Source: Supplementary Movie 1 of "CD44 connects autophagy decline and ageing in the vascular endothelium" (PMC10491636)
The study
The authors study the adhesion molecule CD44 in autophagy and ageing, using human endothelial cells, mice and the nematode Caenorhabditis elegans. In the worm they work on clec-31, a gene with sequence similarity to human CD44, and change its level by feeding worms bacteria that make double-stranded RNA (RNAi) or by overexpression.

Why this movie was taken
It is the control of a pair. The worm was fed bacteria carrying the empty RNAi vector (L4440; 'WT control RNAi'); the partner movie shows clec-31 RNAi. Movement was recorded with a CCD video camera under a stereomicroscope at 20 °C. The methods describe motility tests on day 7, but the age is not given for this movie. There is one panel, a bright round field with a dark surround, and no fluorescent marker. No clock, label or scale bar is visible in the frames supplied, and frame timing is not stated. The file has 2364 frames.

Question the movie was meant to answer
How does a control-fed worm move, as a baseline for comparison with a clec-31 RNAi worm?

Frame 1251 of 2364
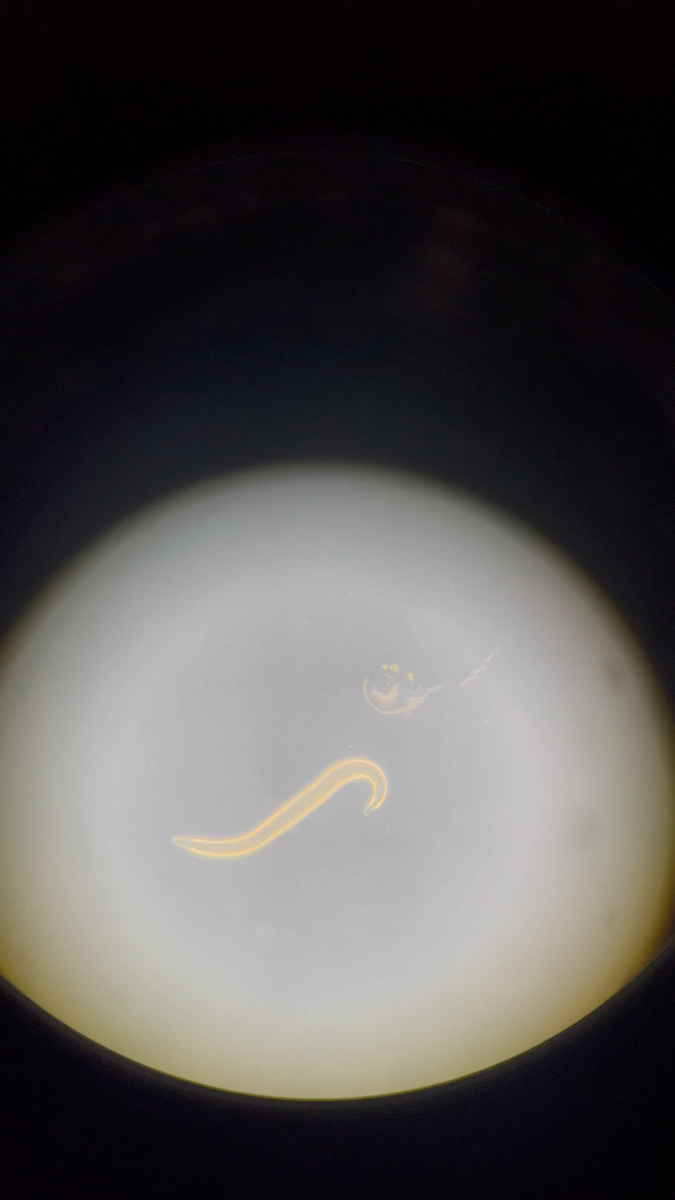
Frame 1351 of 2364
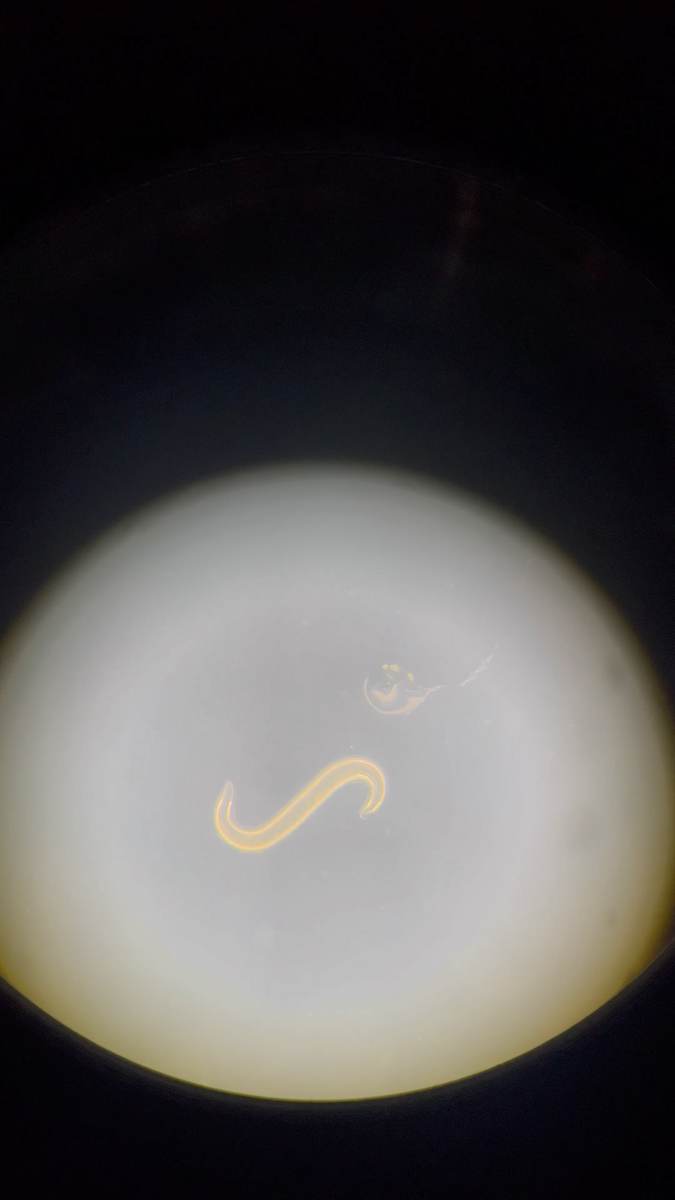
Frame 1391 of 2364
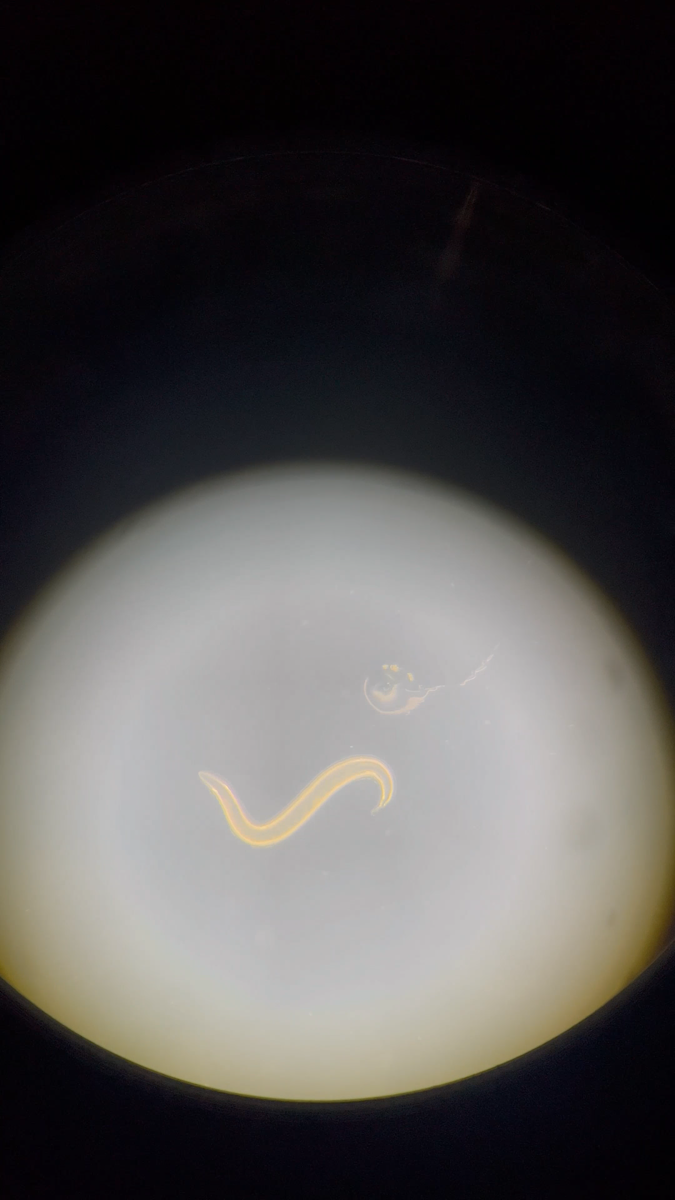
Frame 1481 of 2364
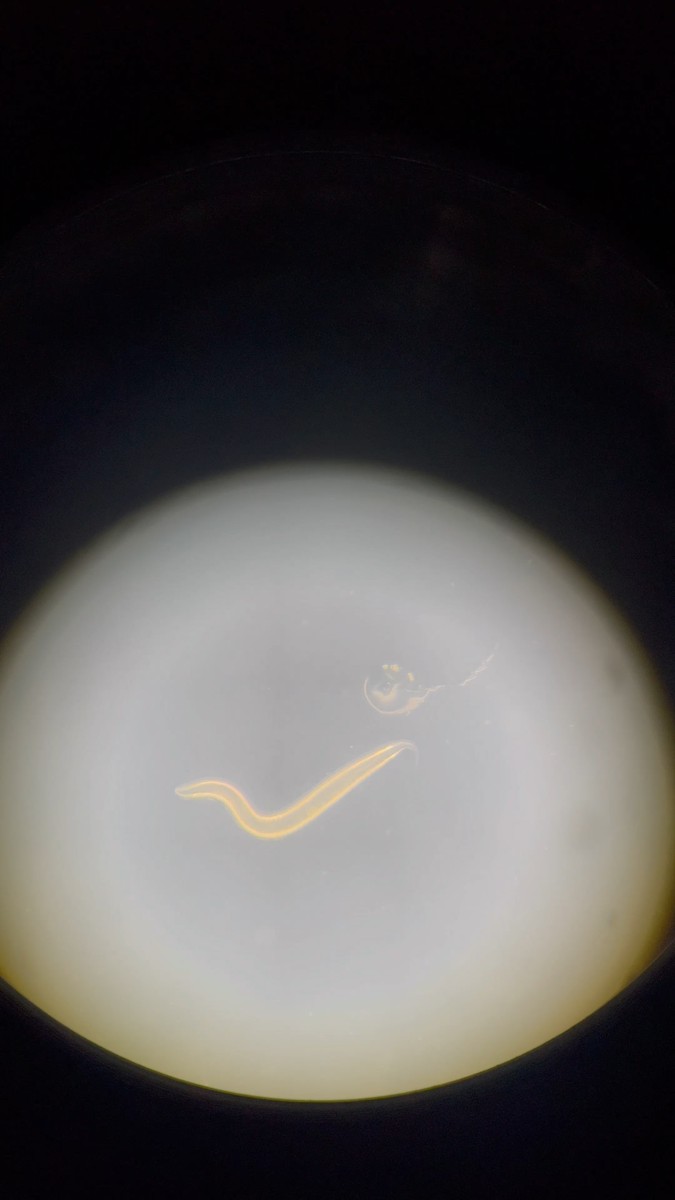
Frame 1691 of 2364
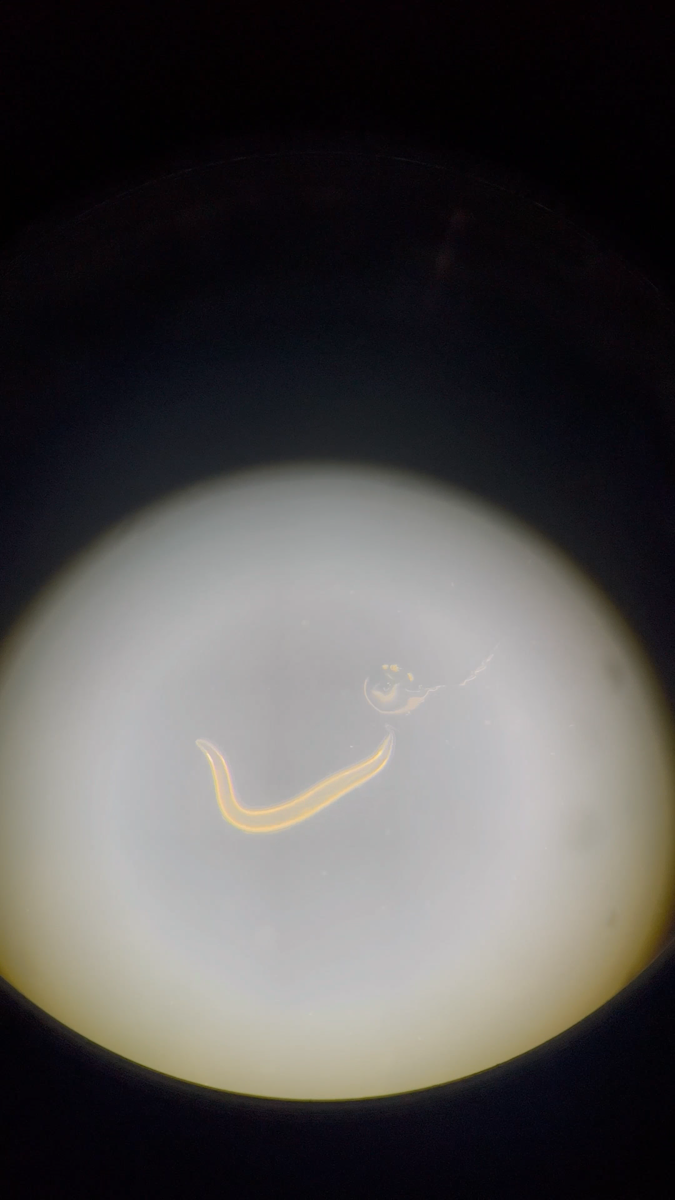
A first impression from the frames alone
A counter-bend dies in the neck, so the head completes a swing that the trunk skips. At 1481-1484 the neck holds a bend opposite to the trunk corner. By 1551 it is a slight dip behind the nose hook, and by 1619 it is gone, leaving head, trunk and tail curved to one side in a C-shape. By 1686 one new corner sits near where the previous one began. In an ordinary forward wave each head bend is handed to the neighbouring trunk. Here a same-side head bend followed before the opposite half-wave was passed on. Inference: head and cord rhythms were only loosely coupled and one half-cycle was dropped. Alternatives are weak drive to the muscles of one side, or mechanical cancellation of a short bend squeezed between two longer ones.

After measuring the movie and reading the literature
A worm's opposite bend fades during a turn
Once in this movie, a control worm made two deep bends to the same side after backing up, and the opposite bend between them faded to nearly straight behind the neck; whether the trunk was never told to bend or was overruled during the turn cannot be seen.

What is seen, in 1 of 1 event in one control worm, is what the first reader described. After a reversal and a deep front bend, the head swings to the opposite side from frame 1441. Midlines traced in 591 of 591 decoded frames show the counter-bend strong in the neck (K=-7.8 at 17% of body length), weaker at 22% (-5.7) and 30% (-1.2), and gone as an opposite bend by about 36%. The body becomes C-shaped, and a second bend to the original side follows where the first had been. It is visible by eye.

What it means is less certain, and the tests that went against me come first. I found a curvature minimum moving on through the trunk, 50% at frame 1637 and 70% at 1673, well above pause noise, and first took it as the counter-wave continuing. A simulation with two same-side bends and nothing between them gives a minimum moving in the same order. Only its 36-72 frames' earlier arrival and slight negative values at 70-75% of the body differ, and the first crest's timing is untidy behind midbody. So the first reader's stated refutation is not cleanly met. Nor does a steady one-sided offset suffice: it would need about +5 behind the neck, which this movie does not show outside the event, and the measured rise in mean curvature is partly circular. The partner worm had more one-sided curvature yet kept the sign of its counter-bend.

What stands is selective loss. Ordinary rearward weakening, measured in the partner movie, predicts -4.3 at midbody; the observed value is +1.3. Both flanking half-waves reached midbody (1541 and 1813), so general loose coupling of head and cord is not shown. Of 3 forward half-waves of the losing side, 3 stopped in the front 44% of the body, but 2 of those stalled in pauses, and the same side bends the trunk when the worm backs up. In the partner movie, 1 of 1 post-turn counter-bend was weakened without losing its sign.

The best reading is a one-sided turn in which the opposite half-wave was strongly reduced on leaving the neck (about 55%); a half-cycle never passed to the cord is next (about 25%). Neural or muscular cause is untested. The nearest paper, PMC5030097, describes turns as a body wave plus a curvature pulse; this is one instance of that kind, with an unusually complete loss. The source paper reports only bend counts.

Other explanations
1. First reader's view: opposite half-cycle not passed from head to cord (about 25%). FOR: no opposite bend at s=0.40-0.60; the passive null fits most of the trough. AGAINST: both flanking crests reached midbody in order, so loose coupling of the two rhythms in general is not shown; trough precedes the null by 36-72 frames and reaches -0.85 at s=0.75.
2. Weak drive to one side (about 10%). FOR: of 3 forward half-waves of that sign in this movie, 3 keep |K|>1 only to s=0.34, 0.41 and 0.44. AGAINST: the other 2 stalled in pauses and ended with reversals, so just 1 of 3 faded while moving; the same side bends at s=0.02-0.72 during backing and to K=-11.1 at s=0.17.
3. Mechanical cancellation between two stronger bends (about 8%). FOR: crests of 8-11 on both sides. AGAINST: movie 2's counter-bend kept its sign next to crests of 9-12. Not excluded.
4. Artefact (about 2%). AGAINST: stable length, overlay and eye agree.
The midbody moved only about 0.05 body lengths per 100 frames or less, so poor forward progress may contribute.

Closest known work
Nearest: PMC5030097 (Broekmans 2016, opened): turns are a superposition of body wave and a head-to-tail curvature pulse, with curvature bias possible after the turn. Same: one-sided curvature on a continuing wave after a reversal. Left as new: only a single description of a counter-bend losing its sign near a third of the body; a constant offset does not by itself fit our numbers.
PMC3391229 (Padmanabhan 2012, opened): turns as abrupt changes in amplitude and phase of head-generated waves passed rearward. Differs: the bend here is not passed on at full size.
PMC5780042 (Fouad 2018, opened): head and tail at different frequencies after neck disruption, some waves not continuous; a true decoupling, but induced.
PMC8560089 (Ji 2021, opened): head oscillator model, propagation out of scope.
PMC6010301 (abstract only): head steering by SMDD proprioception; a lead.

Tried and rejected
Rejected: my earlier claim that the travelling trough shows the half-wave kept its timing past midbody; the passive null gives the same ordering. Rejected: constant offset as sufficient cause. 
Movie 2 first segmentation merged debris; the stricter mask still leaves a false positive streak at s=0.45-0.70, frames 1790-1960, so its second crest behind s=0.40 is not used, and in the unmasked map its counter-bend component ends at s=0.41.
The simple ridge-follower jumped between bends; its endpoints were not used for counting. Scripts failed in a check and after s=0.85; rerun in checks. Frame timing is unknown, so no Hz.

